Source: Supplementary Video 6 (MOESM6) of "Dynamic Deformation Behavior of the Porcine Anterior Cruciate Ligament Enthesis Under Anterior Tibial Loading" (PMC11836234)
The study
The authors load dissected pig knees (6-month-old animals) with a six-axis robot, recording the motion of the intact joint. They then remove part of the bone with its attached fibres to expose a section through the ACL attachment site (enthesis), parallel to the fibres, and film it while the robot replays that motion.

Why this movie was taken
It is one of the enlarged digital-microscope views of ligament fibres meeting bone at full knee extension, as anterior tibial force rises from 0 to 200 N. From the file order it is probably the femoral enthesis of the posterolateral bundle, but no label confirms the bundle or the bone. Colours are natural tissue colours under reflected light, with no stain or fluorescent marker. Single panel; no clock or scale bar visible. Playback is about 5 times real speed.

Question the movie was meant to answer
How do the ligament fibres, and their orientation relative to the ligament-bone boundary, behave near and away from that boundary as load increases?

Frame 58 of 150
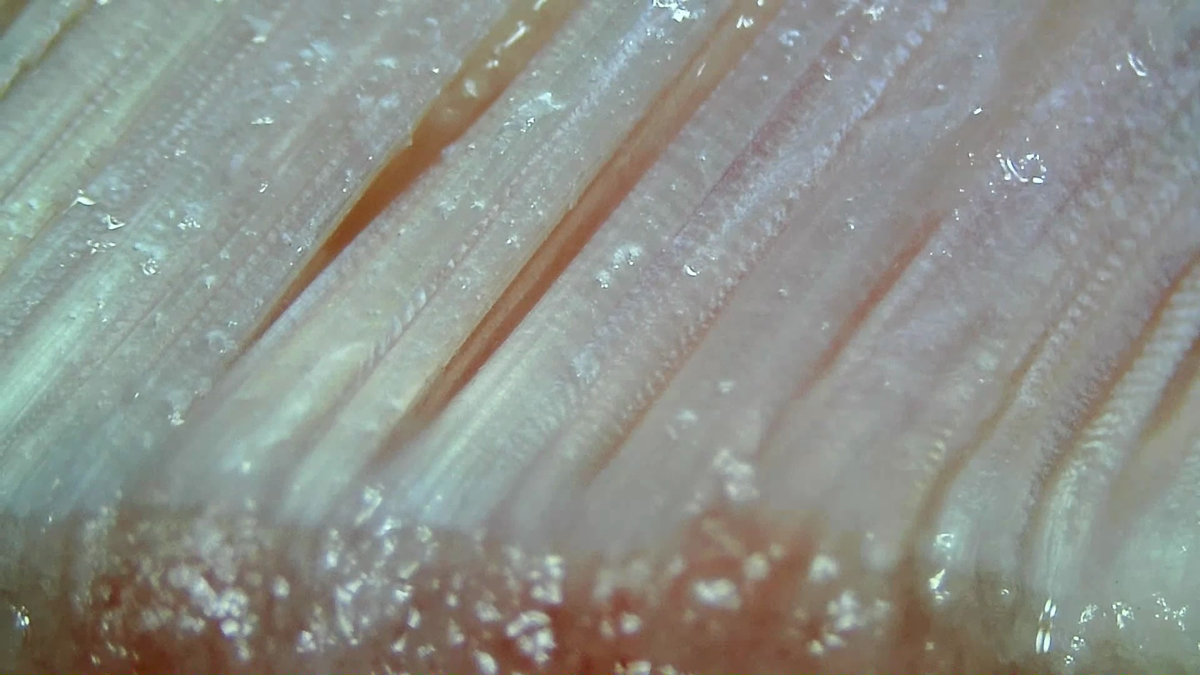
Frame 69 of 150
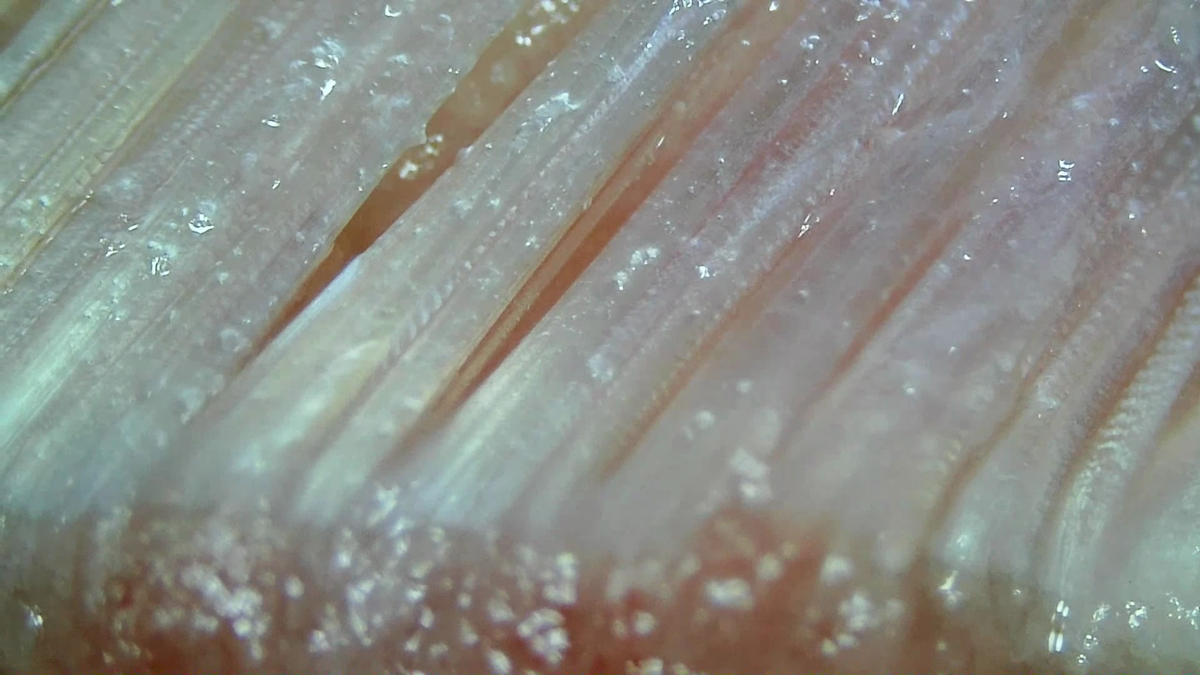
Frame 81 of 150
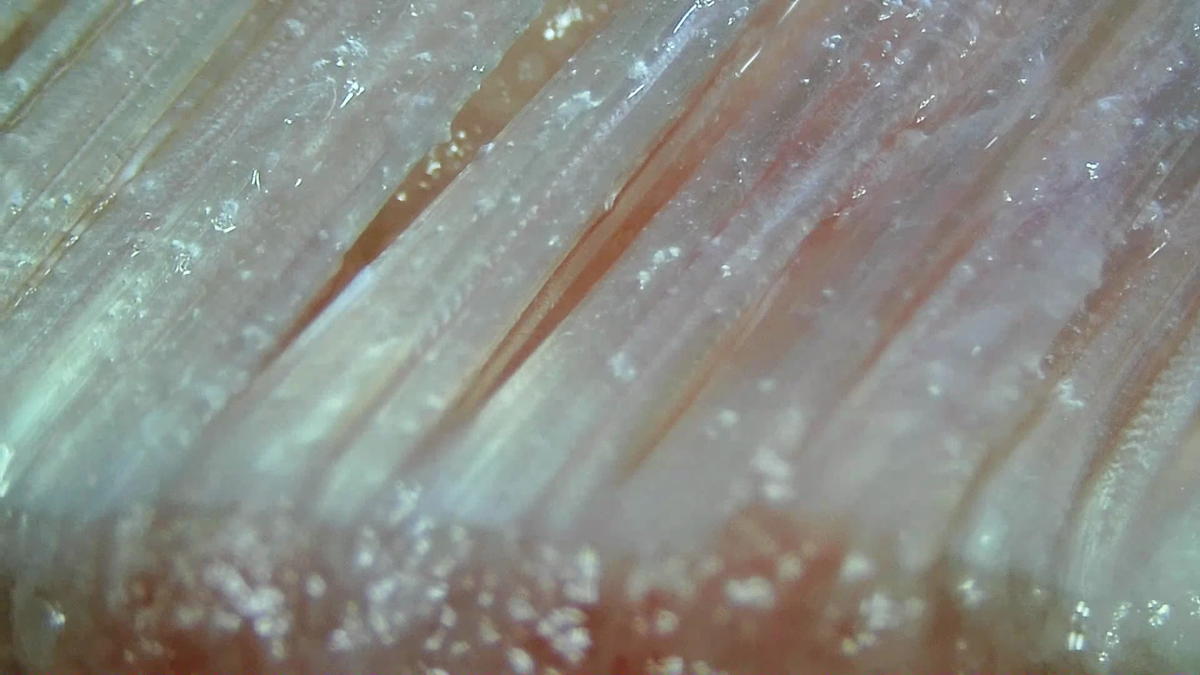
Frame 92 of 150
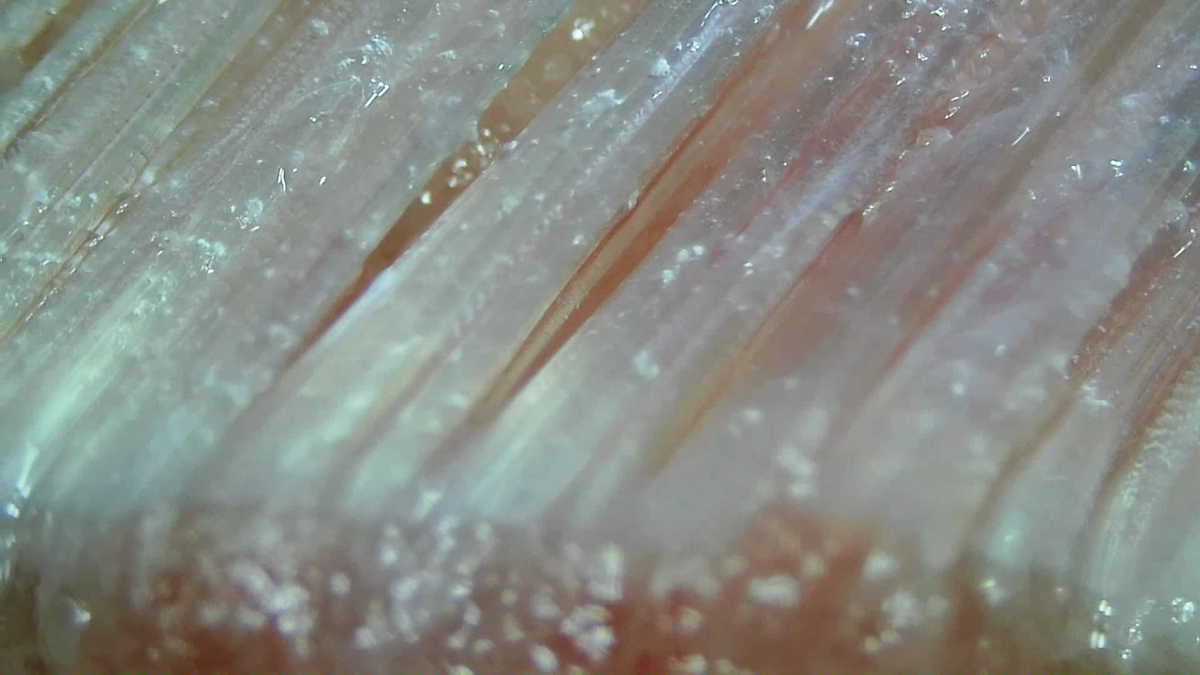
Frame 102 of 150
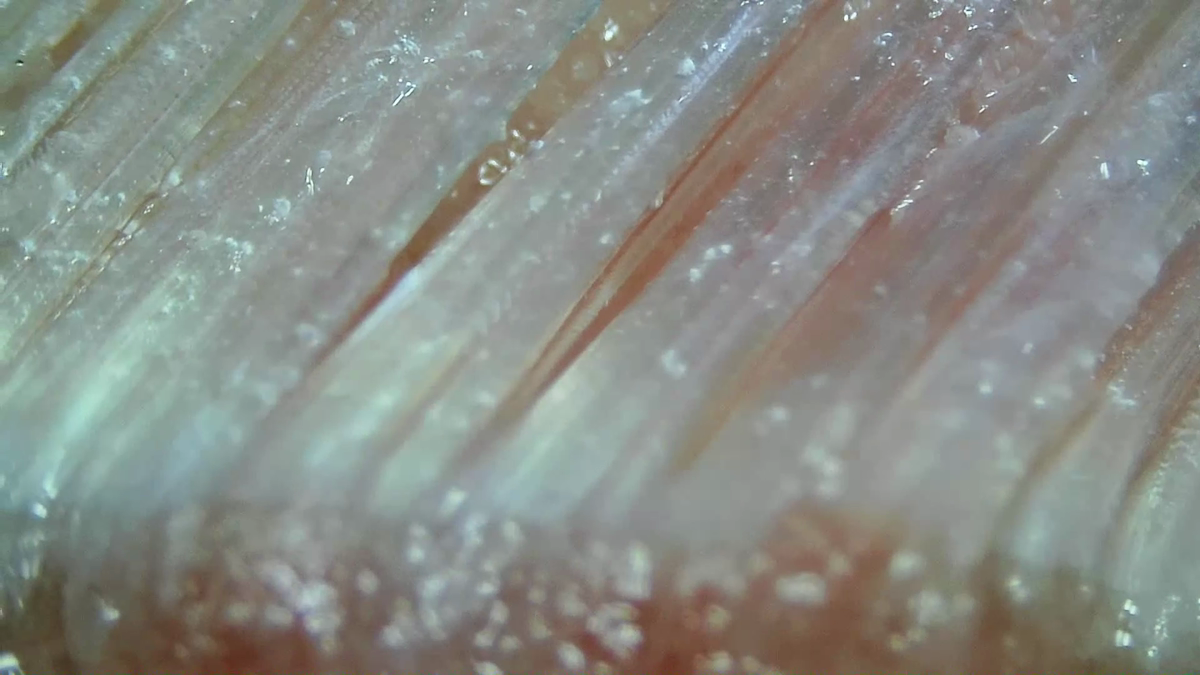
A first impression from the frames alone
Two phases: fascicles turn on nearly still bone, then bone and ligament move as one after most crimp is lost. Seen: bone hardly moves while crimp fades and fascicles lean. From about frames 58 to 69 bone starts to drift in the direction of the lean, and by frame 81 relative turning has nearly stopped. Inference: the slack ligament may first deform alone and, once straight, drag a compliant bone mount or thinned bone block. If so, part of the replayed motion no longer deforms the ligament. The robot's programmed path could give the same sequence.

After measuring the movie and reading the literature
Bone slides late as the loaded ligament tightens
As a robot loads a pig knee ligament, the fibres first straighten and lean over nearly still bone, and then the bone itself slides across the picture, perhaps because the bone and its mounting give slightly, although this was not tested directly.

First, what could not be done: no movie shows the motion replayed with the ligament cut, and no force, pose or clamp marker accompanies the files. The cause of the bone drift is therefore untested. One test that was run speaks against the simplest version: the bone drifts within 10 degrees of the visible fibre axis in only 2 of 6 movies and 35-71 degrees off it in the other 4, including this one at 38.

What is seen is real. Bone moves 3.4 px sideways by frame 49, speeds up at 57-60, reaches about 2.8 px per frame and nearly stops by about frame 137, after 185 px. By frame 61, with 5% of that travel done, the far fascicles have completed 96% of their sideways shift relative to bone, and the mid-band fibre angle has fallen from 56 to about 48 degrees. The phases overlap. Bone creeps earlier, crimp survives at the right edge to about frame 92, and far fascicles, mid band and roots keep shifting slowly toward bone. 'Move as one' is approximate.

Late bone drift recurs in all 5 other movies opened, with a faster, linear late stretch in 6 of 6. The near-arrest of the fascicles does not recur: 0 of 3 other enlarged movies, where only 12-37% of the sideways shift is complete when bone has done 5% of its travel. Motion clearly slows at the end in 4 of 6; movie 8 only halves its speed and movie 7 does not slow.

My inference, about 65%, is that slack is taken up first and then rising tension displaces a slightly compliant chain of bone, cement, clamp and camera holder. The paper says the camera was fixed to the clamps and ligament tension rose linearly, and two low-magnification views move nearly rigidly. The direction mismatch would need unequal mount stiffness or joint contact, neither measured. Carrier motion and a bending camera holder remain possible; a background-plate check was inconclusive.

The source paper is the nearest report. Its text and Figs. 1-6 give crimp loss and fibre angles, and bone translation was not found there. By eye, Fig. 5d was re-cropped following the bone. Fibre angles are taken against the boundary, so in-plane drift should not bias them. Robotic-rig papers opened did not show this drift in the passages read. This is probably an ordinary apparatus effect with practical, not biological, interest.

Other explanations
1. Robot path or moving carrier prescribes the drift (about 15%). For: no pose data, and the direction mismatch in 4 of 6 movies fits it as well as anisotropic mount give. Against: microscope and bone are stated to share a clamp, and a motion made at a steady rate (0.2 mm/s in the intact test) would not obviously show slow creep then a ramp.
2. Microscope holder deflects, for example by contact or cable (about 10%). For: long holder, tip close to the opposite bone in Fig. 1. Against: would have to recur in 6 of 6 movies. In movie 2 one background-plate patch moved about 2 px while bone moved about 20, but one patch moved about 5 and another jumped about 11-22 px and was unreliable, and the plate's attachment is unknown, so this test is weak.
3. Local bending of the cut bone block (about 5%). Against: near-rigid motion in 2 of 2 low-magnification movies and 0.1 deg or less rotation here; movie 2 does rotate 0.5 deg.
4. Tracking, focus or splice artefact (<2%). Against: many patches agree here, smooth kymograph, no duplicated frames. In movies 7 and 8 some patches fell to correlation 0.62 and 0.26, so medians were used.
5. A true switch after which the ligament stops deforming (about 3%). Against: 0 of 3 other enlarged movies; when bone had done 5% of its travel, only 12% (movie 5), 37% (7) and 28% (8) of the ligament's sideways relative shift was done.

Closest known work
Nearest paper opened: the source, PMC11836234 (same movies; crimp loss and fibre angles reported, bone drift not). What is left beyond it: the measured bone drift, its late ramp in 6 of 6 movies, and its mismatch with fibre direction in 4 of 6.
PMC11782322 (opened, passages): cemented bones rigidly clamped in a robot with imposed knee kinematics, ligaments as stiffening springs; the passages returned show no imaging of bone shifting in its mount.
PMC4897923 (opened, passages): force-position control of knees and need for a rigid manipulator; no bone-drift imaging in the passages.
PMC9983254 (opened, passages): hip robot with optical tracking, sub-millimetre calibration error and average trajectory deviations from -0.36 to +3.44 mm; no ligament-loaded drift onset in the passages.
Not opened (search opening only): PMC9412293, displacement errors of low-stiffness robots under force; PMC8546211, fibre straightening and re-orientation behind nonlinear soft-tissue response.
Slack uptake before stiffening, and give of fixtures under load, are established knowledge.

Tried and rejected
Hard two-phase switch: rejected (creep from about frame 35, speed rising to about 97). General two-phase rule: rejected (0 of 3 other enlarged movies). Drift simply along the fibres: rejected as a general statement (2 of 6). Drift stopping at the end in every movie: rejected (4 of 6 clearly). Bone rotation as cause of the lean: rejected here (0.1 deg or less). Crimp contrast as a clock: unusable after about frame 60. Far-right bone patch lost after frame 120 (correlation 0.42). Background plate in movie 2 as a camera-stability test: inconclusive. Fibre-axis coherence in movie 5 is low (0.37), so its 10 deg match is soft. Nine literature searches found no direct report of such bone drift; weak evidence of absence.

